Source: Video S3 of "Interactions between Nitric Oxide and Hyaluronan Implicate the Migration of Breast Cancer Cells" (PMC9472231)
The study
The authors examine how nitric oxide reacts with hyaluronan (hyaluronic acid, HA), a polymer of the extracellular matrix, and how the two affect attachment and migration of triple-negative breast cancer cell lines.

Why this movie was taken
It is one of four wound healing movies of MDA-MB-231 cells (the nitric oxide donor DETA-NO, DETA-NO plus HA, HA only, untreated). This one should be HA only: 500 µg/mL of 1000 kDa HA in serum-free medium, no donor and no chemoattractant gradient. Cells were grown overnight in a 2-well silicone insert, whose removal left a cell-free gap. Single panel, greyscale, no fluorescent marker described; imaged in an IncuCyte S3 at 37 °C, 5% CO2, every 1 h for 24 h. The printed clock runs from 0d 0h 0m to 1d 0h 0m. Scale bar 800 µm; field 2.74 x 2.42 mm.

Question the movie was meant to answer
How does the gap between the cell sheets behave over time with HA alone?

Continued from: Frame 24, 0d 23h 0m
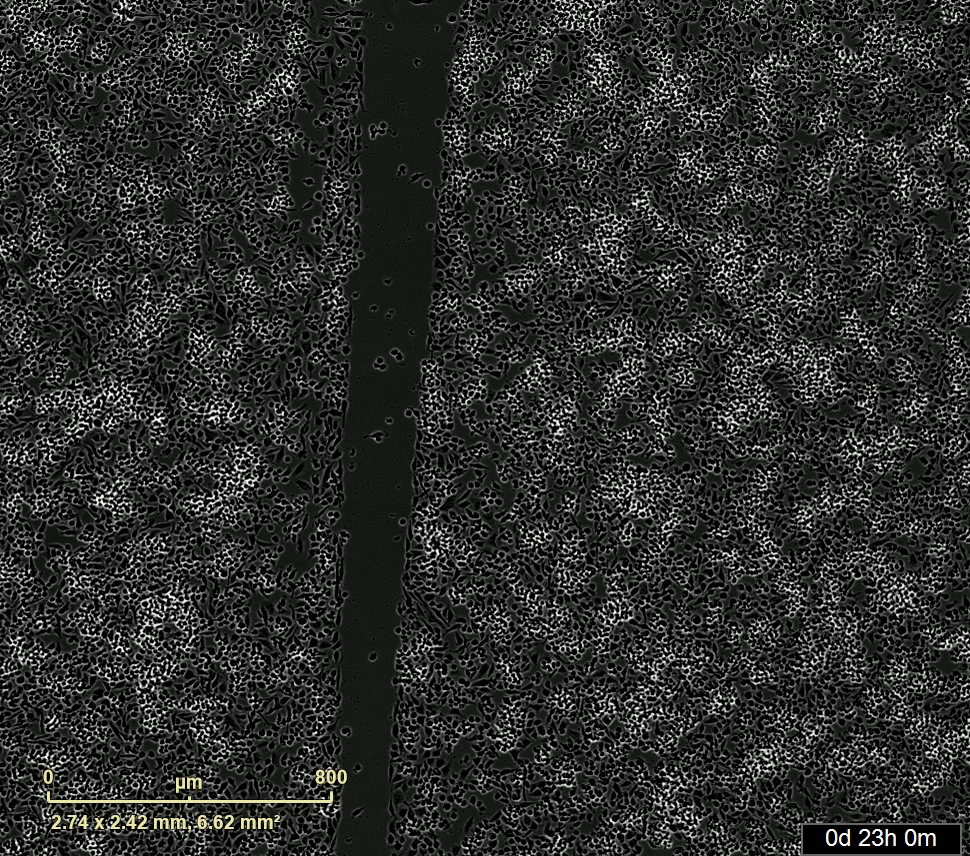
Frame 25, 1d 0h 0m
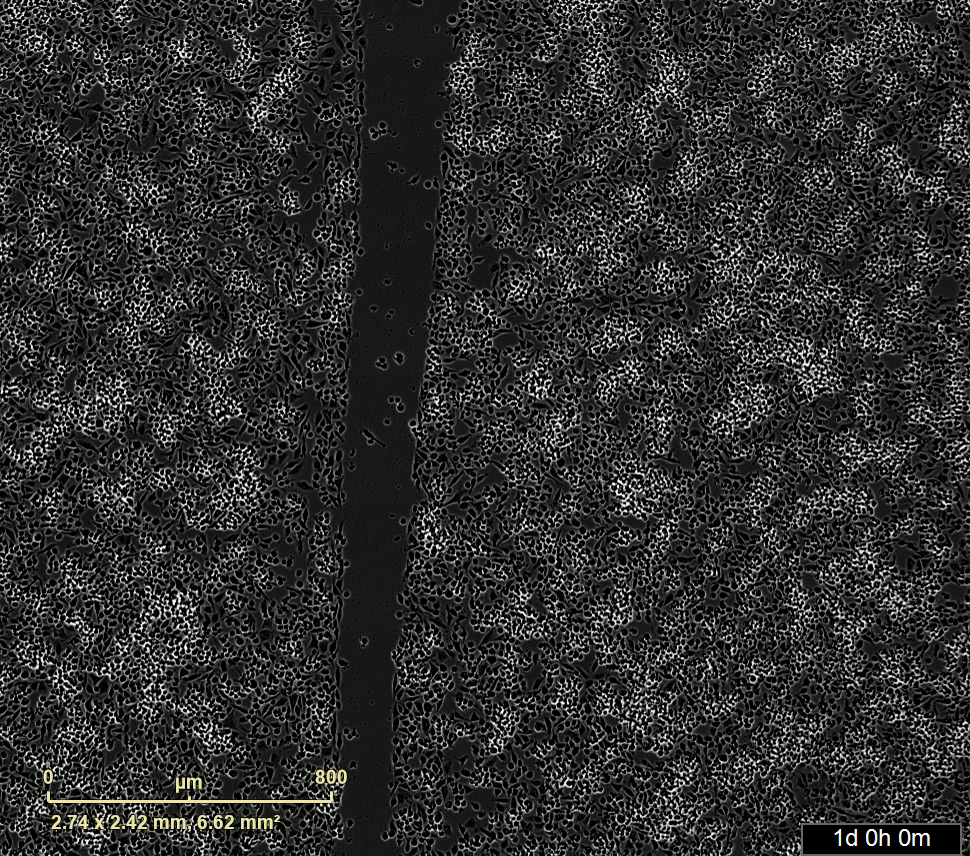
At 24 hours with HA alone, the sheets have not closed the gap. It remains about 180 to 200 µm at mid-height and 140 to 160 µm lower down, unchanged within error over the last hour. Measured from hour 1, more than half of the narrowing came in the first six hours, most of the rest by hour 14, and very little since, so the cells began to invade but did not sustain it.

They are still motile. At mid-gap, the suspected daughter pair, already elongated for the past two hours, stretches into a long, thin spindle of about 80 µm with a second compact lobe, probably two cells in contact. Descendants of a cell that probably crossed the left line can therefore spread on the gap floor. Round cells now form a small group nearer the right margin, either gathered strays or fresh escapees, while the mid-height group barely moves. Within the right sheet, some openings widen between crowded patches that mostly keep their places, so cells are redistributing locally without pushing the edge outward.

Weak outward persistence, an edge constraint, lack of serum or HA-altered adhesion could each explain the stall; this movie alone cannot isolate HA's contribution.

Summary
MDA-MB-231 cells move by actin-driven protrusion, integrin adhesion and rear retraction. With weak cell-cell adhesion, they invade free space as loose individuals. From 1 to 4 h, spindle-shaped cells and clusters led both sheets forward at about 10 µm per hour per side at mid-height, nearer 8 along most of the front. By 6 h the left front's leading cells had stalled on a straight line. At 7 h the field jumped, strays were redistributed and fewer cells were elongated; by 8 h many were elongated again. The companion wells shifted at the same hour, so the plate was probably handled.

After that, cells mostly filled recesses behind increasingly straight margins, where spindles lay parallel to the edge. The mean distance between the sheets fell from about 290 µm at 1 h to 220 at 6 h and 180 at 14 h, then only to about 170 at 24 h. Openings and crowded patches kept shifting inside the sheets, so motility outlasted the advance. One cell apparently crossed the left line and may have divided in the gap, but no others followed it across there. Most strays stayed round.

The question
With HA alone, the gap narrows fast at first, slowly from about 8 to 14 h, then nearly stalls and is still open at 24 h, about 40% narrower than at 1 h. The movie answers this descriptive question well from 1 h on; most of the 0 h frame is out of focus. Both sheets superimpose across the 7 h jump, so the width can be followed through it, although the handling also moved loose cells. The companion movies, whose treatments are likewise matched only by file order, help with the comparison: over the same hours the mean distance falls by about 20% in the untreated field (strewn with displaced clusters, so only a rough value), by about 35-40% with DETA-NO plus HA, and by about 60% with DETA-NO alone. HA alone therefore does not visibly slow closure here. With one field per treatment and different starting gaps, whether it speeds it cannot be judged without replicate wells.

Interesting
1. Cells fill up to straight edges, turn along them and rarely cross (11–24 h). Along its lower half, the left line stays within about 10-15 µm of one place from 2 to 24 h, even through the plate shift, which favours something fixed on the substrate. The insert may have kept adhesive proteins off the gap floor, or left a trace. Straight edges also appear in the DETA-NO plus HA well, whereas the DETA-NO-only front is ragged. I am confident of the alignment but not the cause: the final gap tapers, so both edges need not mark insert walls. Test by coating the gap with fibronectin, with and without HA, and imaging the insert footprint.

2. Crowded patches and openings keep rearranging without pushing the margins outward. This could be undirected motility or cell clustering through HA and CD44. I am moderately sure of the rearrangement and unsure of the mechanism; similar patchiness appears in the companion wells, including the untreated one, so added HA is not required for it. Track labelled nuclei and compare CD44 blockade or hyaluronidase.

3. Most strays stay round, yet a cell that apparently crossed the left line rounds up at mid-gap (16–18 h), becomes a pair (19–20 h) and ends as a long spindle, probably two cells in contact (24 h). The gap floor can thus support spreading and perhaps division, so adhesion may be patchy, or the strays may differ in viability. My confidence in the division is moderate to low. Test with a nuclear label, a viability dye, focal-adhesion imaging and spreading assays on coated and uncoated plastic, with and without HA.

